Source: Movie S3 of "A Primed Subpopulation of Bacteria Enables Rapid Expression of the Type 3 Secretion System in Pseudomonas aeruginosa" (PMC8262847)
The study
The authors use fluorescent reporters and single-cell lineage tracking to ask how genetically identical bacteria differ in expression of the T3SS, a virulence machine, and of its master regulator ExsA.

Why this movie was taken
To follow single PA14 wild-type cells carrying two reporters, and their descendants, as they grow into microcolonies at 37°C. Cells came from nonactivating (calcium) medium. RFP (exsA-mTagRFP-t) reports ExsA production; GFP (PexoT-sfGFP) reports T3SS gene transcription; phase contrast shows all cells. One view at a time, channel named at top left; probably three microcolonies in sequence, each in phase, RFP and GFP, so time restarts with each clip. Frames 15 min apart, 6 to 8 h per series; no clock or scale bar seen in the frames available. Unsure: the file's caption says nonactivating pads (5 mM CaCl2) and only RFP and GFP, but the text citation and the Phase label suggest T3SS-activating pads (10 mM NTA); the captions of Movies S2 and S3 seem swapped.

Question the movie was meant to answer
How do the RFP and GFP signals behave over time in individual cells and their descendants, within and between microcolonies?

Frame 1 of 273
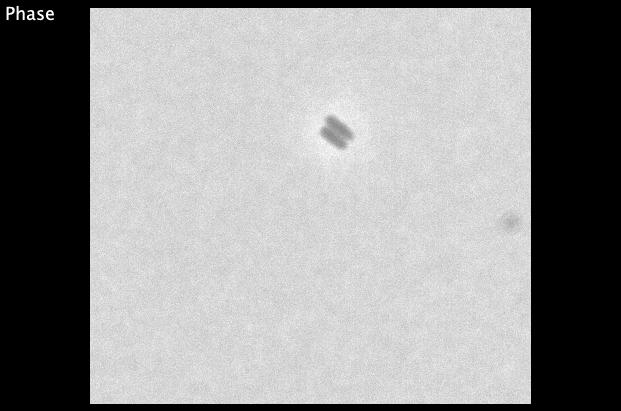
The founders of this microcolony are two short *P. aeruginosa* rods lying side by side, probably sisters from a recent division that have slid alongside each other, although two cells that landed together would look the same. Both are dense, intact rods in phase contrast, but this view cannot show whether either is expressing the T3SS.

The T3SS is a needle-like machine that injects toxins into host cells. From other work, its genes are transcribed when ExsA is free. With calcium present, secretion is blocked and ExsE stays inside, holding ExsC, so ExsD can bind and inhibit ExsA. When calcium is chelated or a host cell is touched, ExsE is secreted, ExsC captures ExsD, and the freed ExsA activates T3SS promoters, including the one driving its own operon. That positive feedback could turn small differences in ExsA between identical cells into distinct, heritable states.

The exsA reporter will show ExsA production and the PexoT reporter its transcriptional output, with growth and division diluting both stable proteins. The founders come from calcium medium, so they probably start mostly off. This pad most likely chelates calcium, because the companion movie, with one colony and only the two reporters, fits the calcium-pad description better. Whether descendants switch on, and whether relatives agree, remains open.

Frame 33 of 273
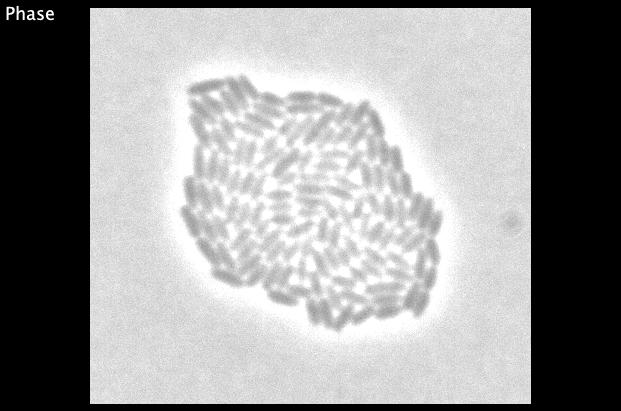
The two founders have grown into a single-layered microcolony of roughly 180 to 200 cells. Both divided within the first 60 minutes, making two end-to-end pairs. Colony area then doubled about every 72 minutes for the first five hours and about every 85 to 90 minutes after that, so growth slowed somewhat as the colony crowded. Nutrients or oxygen may have begun to limit the cells, but squeezing would have a similar effect.

Elongating rods push on their neighbours, buckling the early file and breaking the colony into patches of aligned cells. Daughters start out as neighbours, so relatives probably tend to stay clustered, though this shoving can separate lineages. The paler interior is probably phase-contrast shading in a crowded colony, not lysis or a T3SS state.

Over six to seven generations, dilution alone would cut any stable reporter inherited from the founders about 90-fold. Strong signal in late descendants would therefore need continued synthesis. Whether any cells express ExsA or the T3SS is still unseen here.

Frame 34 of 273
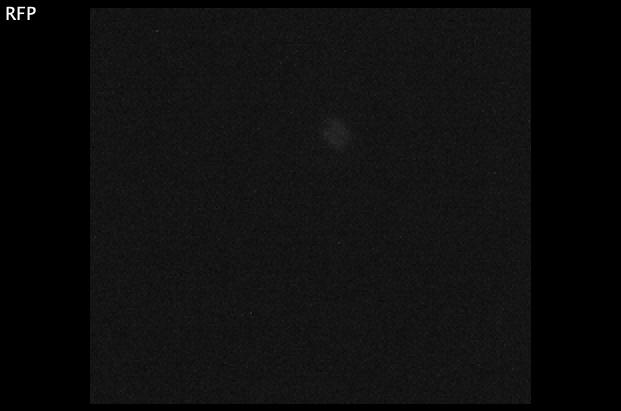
The series has restarted at the founder stage, now reporting ExsA production instead of cell bodies. The founders carry a weak but definite exsA-reporter signal: one dim patch, about the size of the two adjacent rods, stands several times above camera noise, assuming this is the same microcolony. ExsD should hold most ExsA inactive in cells from calcium medium, so a low level is expected, but it need not mean that no ExsA is made.

In other work, exsA also has its own promoter, activated by Vfr, and in calcium medium some cells make enough ExsA from it to become "primed", carrying ExsA without transcribing effector genes (PMC13251382). These founders could be such cells. The glow may instead be protein left from earlier expression, or partly autofluorescence, and the two rods blur together too much to compare.

If synthesis has stopped, the signal should roughly halve with each cell doubling. Holding steady or brightening would mean continued ExsA production, or slow maturation of reporter already made.

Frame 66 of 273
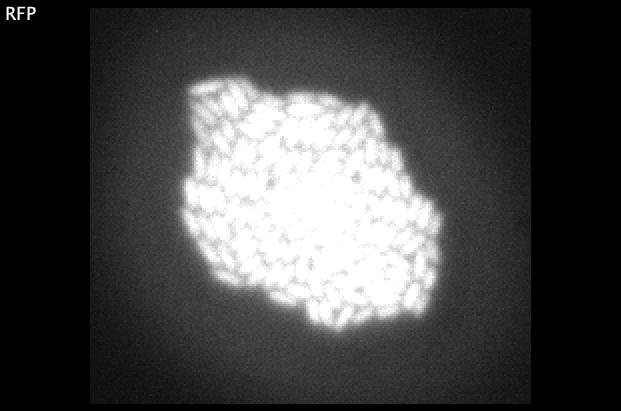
Every descendant is now producing ExsA, and production is outpacing dilution. The rise starts at once: exsA-reporter signal per unit cell area roughly doubles in 45 minutes, before either founder has divided, then climbs almost linearly through the 8-, 17-, 40- and 90-cell stages to roughly 200 cells, some 15 times the founder level. This rules out leftover founder protein as the main source. Because the reporter takes about 87 minutes to mature (PMC13251382), part of the first hour's gain may come from protein already made in calcium medium, so these founders were probably making ExsA before they reached the pad.

A constant synthesis rate per cell would level off after a few generations. Here even edge cells, which receive less stray light from neighbours, keep brightening, so the rate per cell probably rises, by about twofold. Autoregulation by freed ExsA would explain this, though increasing Vfr-driven transcription could contribute.

Relatives brighten together, with modest differences and no clearly dark sublineage, so ExsA production looks graded across this colony rather than on or off. The brighter centre is probably overlapping glow, and saturation now hides variation. Producing ExsA does not prove it is active; the PexoT reporter must test that.

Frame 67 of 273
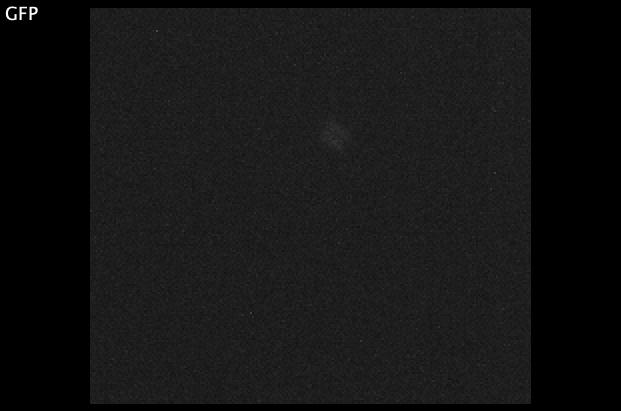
At the start of its growth, the founder pair shows almost no T3SS transcription. The series has restarted with the PexoT reporter, and the two founders, presumably the same cells, form one patch barely above background, so the bright descendants have not switched off. Founders from calcium medium would be expected to look like this, since ExsD holds most ExsA inactive and PexoT depends on free ExsA.

The faint glow could be leaky transcription, reporter left from earlier expression, or autofluorescence from flavins or pyoverdine, which is stronger in this channel. The two cells cannot be told apart, and brightness cannot be compared directly between reporters.

This series tests whether the ExsA that accumulated in every descendant is active. If ExsA is freed, PexoT output should climb too. If ExsD still restrains it, exsA could rise through Vfr while PexoT stays low. A threshold response would leave some lineages dark despite abundant ExsA.

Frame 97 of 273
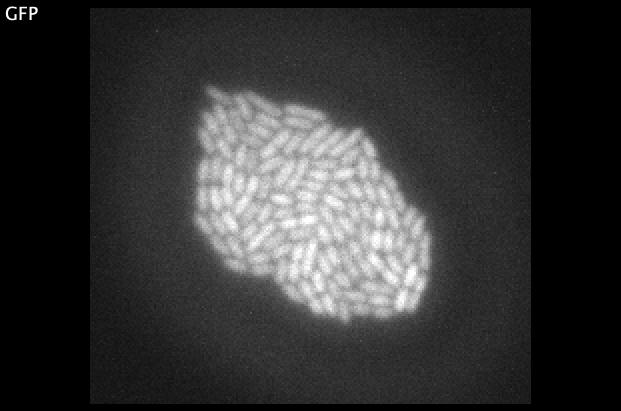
All descendants now carry more PexoT-driven reporter, so T3SS transcription is rising across the whole family, and I see no lineage left dark. The rise begins early: signal per unit cell area is flat for about 15 minutes, has doubled by one hour as the founders finish dividing, and then climbs nearly linearly, reaching about 15 times its starting level by 7.5 hours. It steepens only modestly after 5 hours, and part of that is neighbours' glow in a packed colony. Because cells keep doubling, this still needs a two- to threefold higher synthesis rate per cell.

The curve closely parallels the exsA reporter's, so I see no sign that output waited for ExsA to pass a late threshold. The exsA reporter matures much more slowly than this one (PMC13251382), so a shorter delay between the two could be hidden. Freed ExsA activating PexoT and its own operon would explain the parallel rise. Cells of the same strain on a calcium pad, in a companion movie, glow at about the starting level seen here and gain only about 60% in six hours, so leaky transcription or pyoverdine cannot explain this increase.

Cells differ modestly, and a few of the brightest sit together near one end, possibly relatives. Whether other families do the same needs comparison with other microcolonies.

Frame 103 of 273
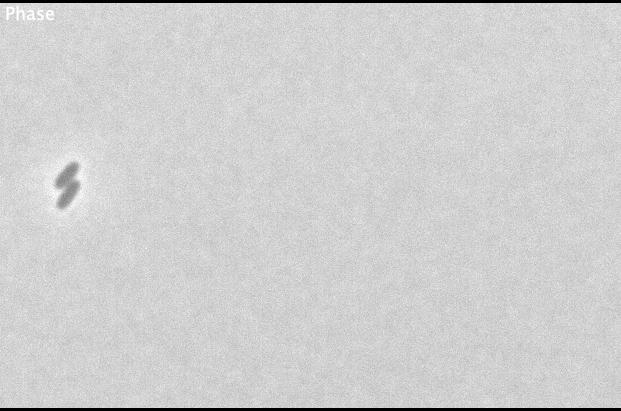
The first family ended with PexoT transcription still rising. Reporter levels climbed in nearly all cells over its last 30 minutes, outpacing dilution. No cell was dark, though dimmer cells cluster at one pointed end of the colony and brighter ones elsewhere, as expected if relatives share expression levels, although less stray light at that tip could contribute.

A second family now starts from one rod, giving an unambiguous single ancestor. The rod lengthens by about 40% in 30 minutes and pinches at midcell, where the FtsZ-driven division machinery builds the septum. Its two halves then bend at the junction, and by 45 minutes the daughters have slid side by side. Growth against pad friction probably buckles the pair once the septum weakens. This supports my guess that the first founders were sisters.

Such prompt division shows a healthy founder, but phase contrast says nothing about its ExsA state. The daughters share its cytoplasm, so they should start with similar ExsA and reporter levels.

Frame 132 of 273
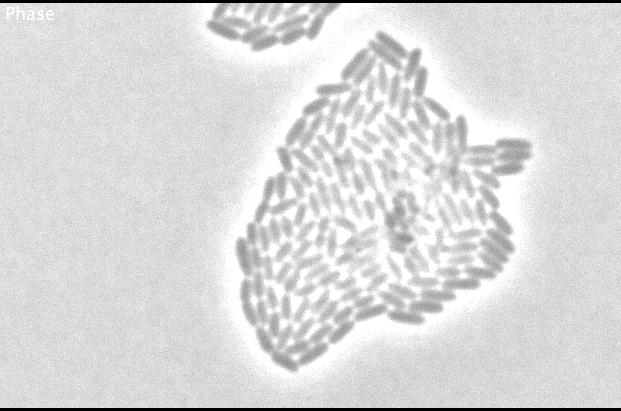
Over about seven hours, the second founder's two daughters have become a family of roughly 200 cells or a little more. Colony area doubled about every 60 minutes over the first few hours and about every 80 minutes over the last three, so growth slows as the colony crowds, as it did in the first family. At the same age this family grows faster than the first, which took about 72 minutes to double early on. A stronger reporter here could therefore not be blamed on slower dilution.

Growing rods first buckled their file into a bent, elongated colony, which then filled out into a continuous sheet. In the last 75 minutes or so, a tight dark cluster became distinct in the interior. Crowded cells there are probably being squeezed out of plane, tilting or starting a second layer, though phase contrast cannot exclude damaged cells. Overlapping cells would add their fluorescence, so a bright spot there need not mark a high-expressing lineage.

A separate microcolony has entered view as the field drifted and both grew. Its ancestry is unseen, so its cells should not be counted as this founder's descendants.

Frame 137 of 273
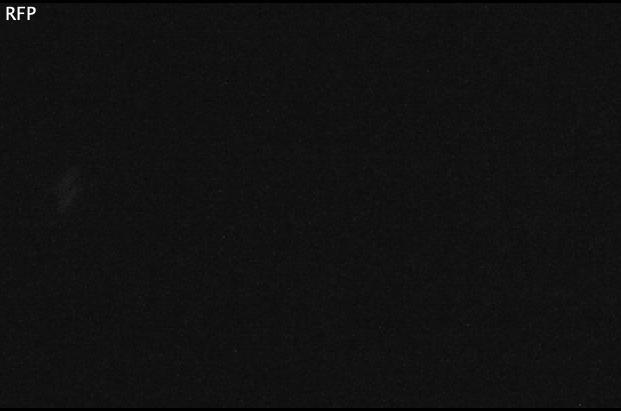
The second founder's two daughters carry only a weak exsA-reporter signal, so this family, too, begins with little ExsA. The series has restarted to report ExsA production, and by frame order this is about an hour in; the crowded colony has not gone dark. The sisters lie side by side as two faint parallel streaks, with no convincing difference in brightness. Dividing one cytoplasm should give each a similar concentration of ExsA and reporter, although the signal is too close to camera noise to exclude modest differences.

This start is slower than the first family's. There the signal had more than doubled by one hour; here it has risen only slightly since the single-rod stage. These cells are therefore probably not making much ExsA yet, which fits ExsD holding the autoregulatory loop quiet in calcium-grown cells, with basal, probably Vfr-driven, transcription supplying some ExsA. Leftover reporter or autofluorescence could still contribute. With cells doubling about hourly, steady or increasing signal per cell would mean continued production. If this family then rises much more or less than the first, that would point to differences between lineages rather than between sisters.

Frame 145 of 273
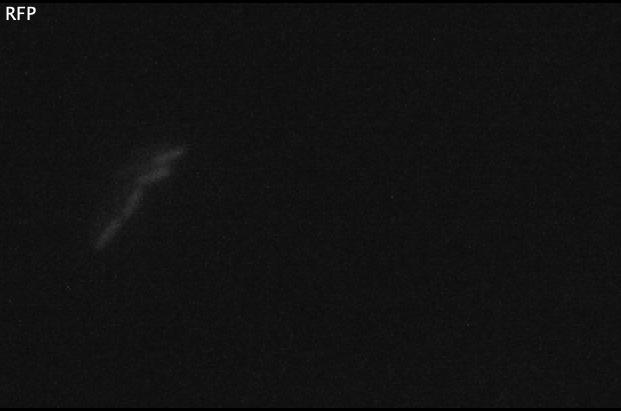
The second family is splitting into high and low ExsA producers along lineage lines. For about the first hour of this interval the exsA-reporter signal stays faint and similar across the cells. Over the last 45 minutes or so it climbs in one file of about four end-to-end rods, while cells beside them remain a dim haze. At about three hours this family has 8 to 10 cells in phase contrast, so the bright file is roughly half of it. The two founder sisters lay side by side and each then divided along its own axis, so one file should descend from each sister, and the bright file is probably one sister's whole line.

Brightening despite division means that the bright lineage is making more ExsA. Its cells are similarly bright, as expected if a chance rise in ExsA engaged the autoregulatory loop in an ancestor and was passed on through shared cytoplasm. The dim cells may have only basal transcription. At the same age, phase contrast shows both files as equally sharp rods lying flat, so poor focus on the dim file is an unlikely cause, and the first family showed no such split. PexoT must show whether this ExsA is active.

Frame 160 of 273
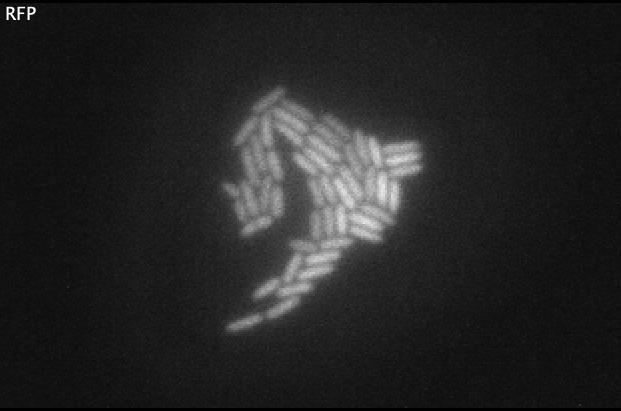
Part of the lineage that lagged has also raised ExsA production, while the rest stays near off. Over 3.75 hours the lit part of this family grows to roughly 60 to 70 cells and brightens throughout despite dilution. The bright file's apparent descendants lead. A side arm, which branches from the dimmer file, goes from haze to clearly outlined rods but remains somewhat dimmer. The thin, uncrowded tail outshines the arm, so neighbours' glow does not explain the difference.

The dark gap between arm and tail is not empty: at the same age, phase contrast shows it packed with intact rods, about a quarter of the colony's area. They appear to come from the other half of the dim file. The simplest pedigree is that one founder sister's line switched on first, one daughter of the other sister founded the later arm, and her sister founded the dark quarter.

An ancestor that engaged autoregulation, or inherited more ExsA, could pass that state on through shared cytoplasm, while a cell below the needed level could pass on near-off. Neighbouring kin stay alike for several divisions, suggesting memory. PexoT must show whether these differences matter for T3SS transcription.

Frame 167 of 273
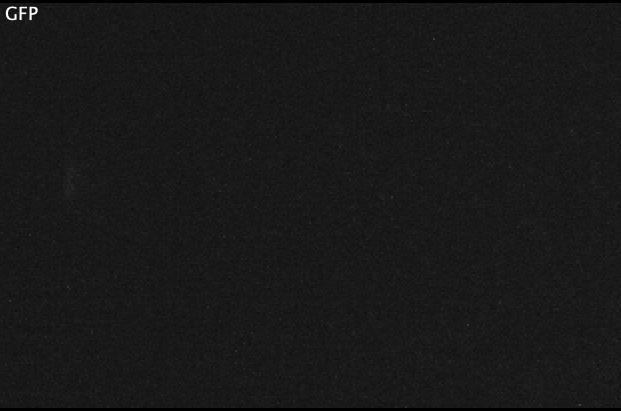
The lit lineages of the second family keep raising ExsA production until this series ends, while the dark quarter stays near off. Over the last 75 minutes the family nearly doubles, which alone would almost halve a stable reporter, yet the lit cells get brighter. The main body still leads the side arm. The dark region between arm and tail grows in step with the colony, keeping about the same share of its area, so its cells are evidently alive and dividing without making much ExsA.

One cell at the arm's tip breaks from its dimmer kin. It is only slightly brighter than they are at first, then becomes one of the colony's brightest over about 30 minutes, while the cell touching it, possibly its sister, stays dim. Autoregulation could have amplified a chance excess of ExsA there, so inheritance would bias a cell's level without fixing it. A cell tilting upright, or a damaged one, could also look bright, so this is only suggestive.

The founder then reappears in the PexoT series as a faint patch about one rod long. T3SS transcription therefore starts near the detection limit, as in the first family. The test now is whether PexoT output rises first in the leading lineage, and in that one cell.

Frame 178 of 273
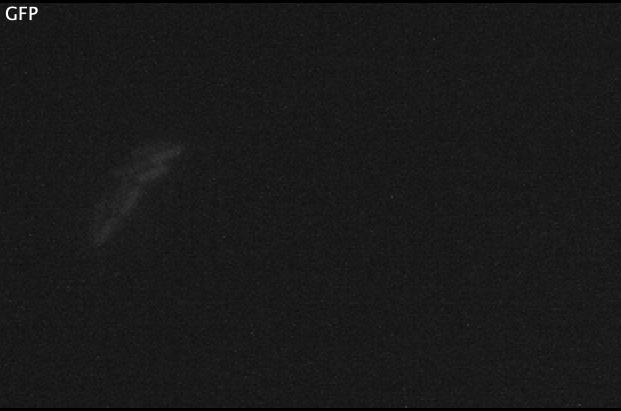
T3SS transcription begins to rise early in the second family, and it seems to do so first in the lineage that led in ExsA. For roughly the first 1.75 hours, the PexoT reporter stays barely above background while the cells grow and divide. Dilution should have dimmed any leftover reporter, so leaky transcription or autofluorescence probably maintains this glow. Over the next hour signal per cell climbs, most clearly in a file of end-to-end rods along one flank, while the cells beside them remain hazy.

At the same age, the exsA reporter picked out the same file beside dim kin, apparently one founder sister's line. ExsA there is therefore at least partly active, and its lead carries through to its target promoter, as shared inheritance of free ExsA would predict. Focus could sharpen one file in both channels, but phase contrast shows both files lying flat and equally sharp at this age, so a real difference is likelier.

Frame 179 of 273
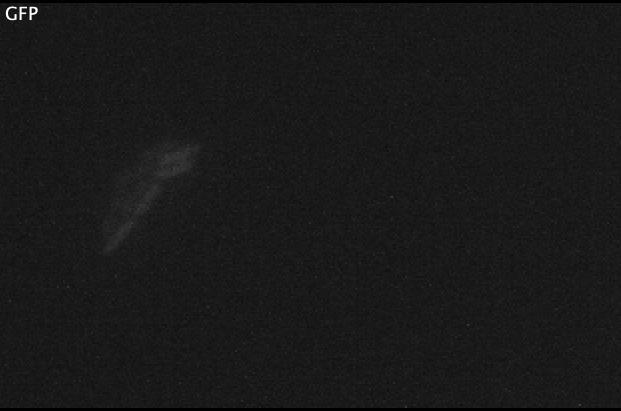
The second family's T3SS transcription keeps rising and stays uneven. In this single 15-minute step, PexoT signal per unit cell area gains roughly 15 to 20%, although growth alone would dilute a stable reporter by about 15%, so synthesis is well ahead of dilution. The file of end-to-end rods along one flank is still the most distinct, while its neighbours remain a haze.

Cell arrangement also changes. The file straightens and extends, and two bright rods at its end close the gap between them, probably as growing cells push and slide past one another. The brighter patch there may be partly their glow adding together.

By frame order, the family is now just over three hours old, when the exsA reporter also showed a bright file. That supports a shared lead in ExsA and its output.

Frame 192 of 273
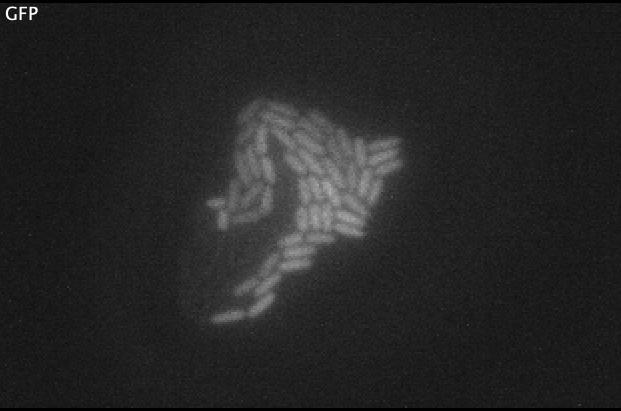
T3SS transcription now rises strongly in most of the second family, and the lineage lead persists. Over 3.25 hours, PexoT signal climbs slowly at first, then faster in the last two, despite about three divisions, so synthesis per cell is increasing. The body and thin tail lead. Side-arm cells sharpen and brighten later, yet mostly stay dimmer, as a delayed rise in free ExsA would predict. This tracks the exsA pattern and suggests that much of the accumulated ExsA is active.

Between arm and tail, however, a very faint patch persists with little gain beyond its neighbours' glow. Phase contrast at this age shows intact rods packed there, filling about a quarter of the colony, and only about 75 to 80 of roughly 100 cells are lit. The same region stayed dark in the exsA series. This sublineage has therefore stayed near off in both reporters, probably below the level that engages autoregulation: part of the lagging half switched on late, and part did not.

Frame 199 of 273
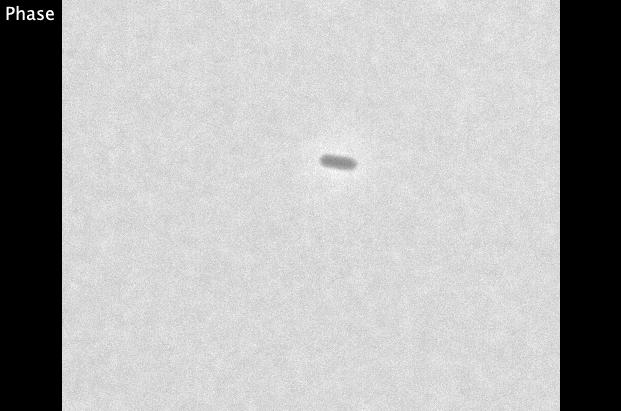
The second family ends split in T3SS transcription: most cells are strongly on while a coherent patch stays nearly off. Over its last 90 minutes the PexoT reporter brightens throughout the lit lineages despite roughly one doubling, so synthesis per cell is still rising. The body leads and the arm remains dimmer, so the head start persists. Between arm and tail, faint rod-like texture and an outer edge now show in the dark patch beside sharply focused bright kin. These are living descendants whose ExsA apparently never engaged autoregulation, a near-off state inherited by a sublineage. Their patch has kept about a quarter of the colony's area for four hours, about what one of the founder's four granddaughters should leave. They have thus grown at the same pace as their lit relatives, so T3SS expression shows no growth cost inside this colony.

The neighbouring microcolony entering view is also barely visible, so a whole family can apparently stay near off on the same pad.

A third family now begins from a single intact rod, whose expression state phase contrast cannot reveal.

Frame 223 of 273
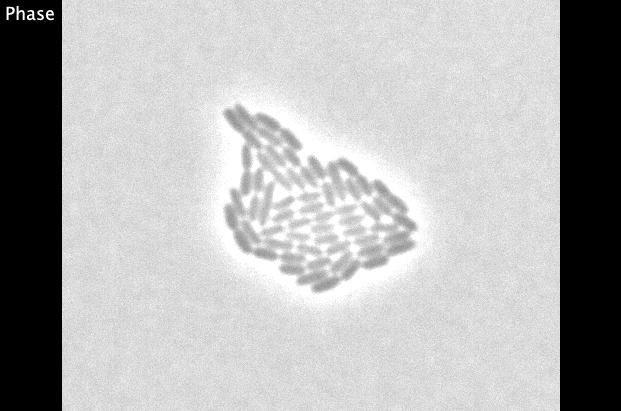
The third founder has produced a single-layered family of about 80 cells in six hours, passing through 2, 4, 8 to 9, roughly 20 and 40 at successive hours. Colony area doubles in just under an hour at first and in about 65 to 70 minutes by the end, with no lag. Over the same six hours this family expands nearly 60-fold, almost exactly as the second family did, while the first family managed about 29-fold. Six rounds of division would dilute inherited stable reporter about 60- to 80-fold. T3SS expression is known to slow *P. aeruginosa* growth (PMC13251382), so outgrowing the first family could hint at low expression. The second family, however, was mostly on and grew just as fast, so growth rate is a poor predictor here.

The first two daughters lie side by side by one hour, and at two hours four cells form two side-by-side pairs set end to end. If each daughter divided along its own axis, each pair contains cousins, not sisters. The narrow arm that later projects from one end, apparently growing from one pair, may therefore mix both lineages, so position alone will be a poor guide to ancestry when the reporters appear.

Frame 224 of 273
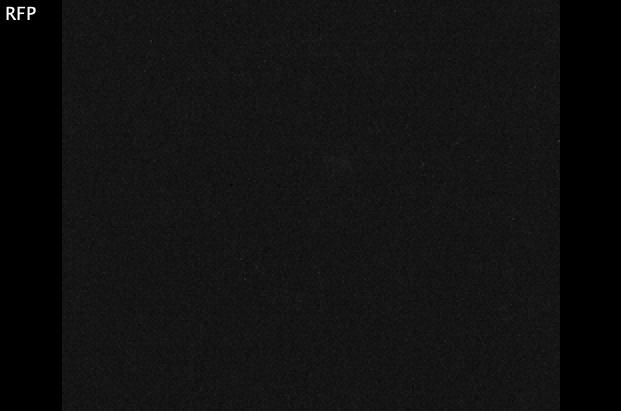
The third founder carries only a trace of exsA reporter as its growth begins. The series has restarted, so the roughly 80 descendants have not lost their signal. One faint patch, about one rod long, marks what is presumably the same founder, barely above camera noise. This again fits low, basal ExsA in a calcium-grown cell, with ExsD probably keeping autoregulation quiet, though autofluorescence or leftover reporter could account for the glow.

The founders did not all start alike. The first family's pair had about three times this exsA signal, while its PexoT glow was no more than an unactivated cell's. The first family may thus have begun with cells already making ExsA, "primed" in the language of other work (PMC13251382), and the third with a cell that was not. If this family ends lower, the difference could have been present from the start.

Growth also matters. At equal synthesis, this family's shorter doubling time would lower a stable reporter's steady level by only about 15 to 20% relative to the first family. A family that stays near dark would therefore point to little ExsA synthesis, not just stronger dilution.

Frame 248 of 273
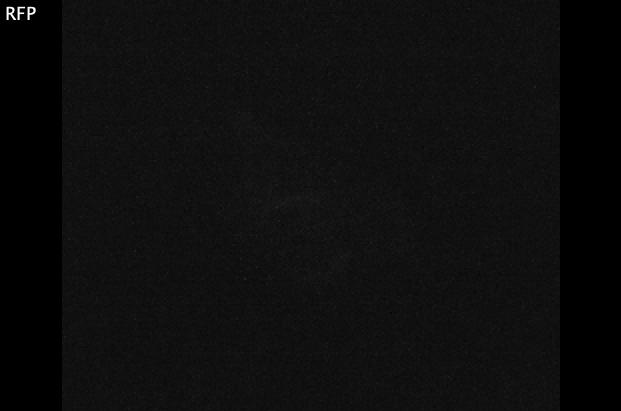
The third family stays near off for ExsA through almost all of its growth: a living, dividing lineage reaches about 80 cells without broadly engaging autoregulation. The founder's trace remains a faint patch during the first two hours, spreads into a dim haze by three, and is nearly lost in camera noise at four to five. Signal per cell area falls only two- to threefold where dilution alone would leave about a sixtieth, so a small source, perhaps basal Vfr-driven transcription or autofluorescence, keeps renewing it. In the last 30 minutes one short, curved file of rods, and a small spot near the opposite edge, rise to more than twice their neighbours' signal, clearly above noise. A few related cells may be starting to make ExsA, though sharper focus could exaggerate this.

The first two families were clearly brightening by this age, and the small difference in growth cannot account for such a gap. The first family's founders already carried about three times more exsA reporter, and the two series share the same brief changes in background light, so they probably come from one run with one display scale. A difference in ExsA present at the start, amplified by autoregulation and passed to descendants, is therefore likely. PexoT should now stay low too.

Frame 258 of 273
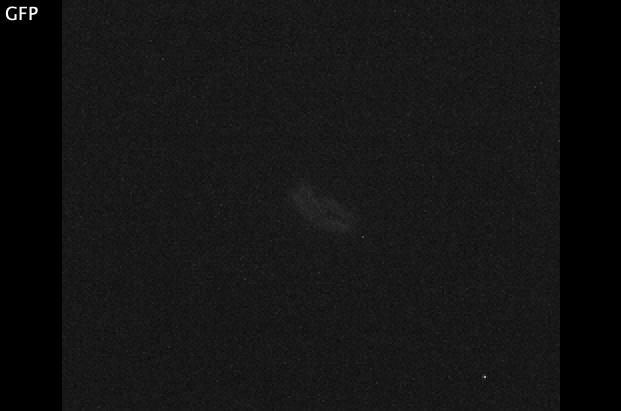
The third family keeps T3SS transcription near its floor as it begins to divide, with no sign yet of ExsA switching it on. The series has restarted with the PexoT reporter, and over about 2.25 hours the founder's faint rod becomes two side-by-side daughters, then two pairs whose growth bends and lengthens the cluster. The glow spreads as the cells multiply, but stays about as weak per cell, and neither pair clearly leads.

Slightly more than two doublings should dilute a stable inherited reporter about fivefold, so something must be replacing it. Low, leaky PexoT transcription is likely, but flavin autofluorescence, which growing cells renew, would look the same. A somewhat clearer signal here than in the exsA series therefore does not mean transcription without ExsA, because the channels cannot be compared directly.

This is not yet proof of an off lineage: the second family looked similarly quiet until about this age. The next few hours must separate delay from an inherited near-off state.

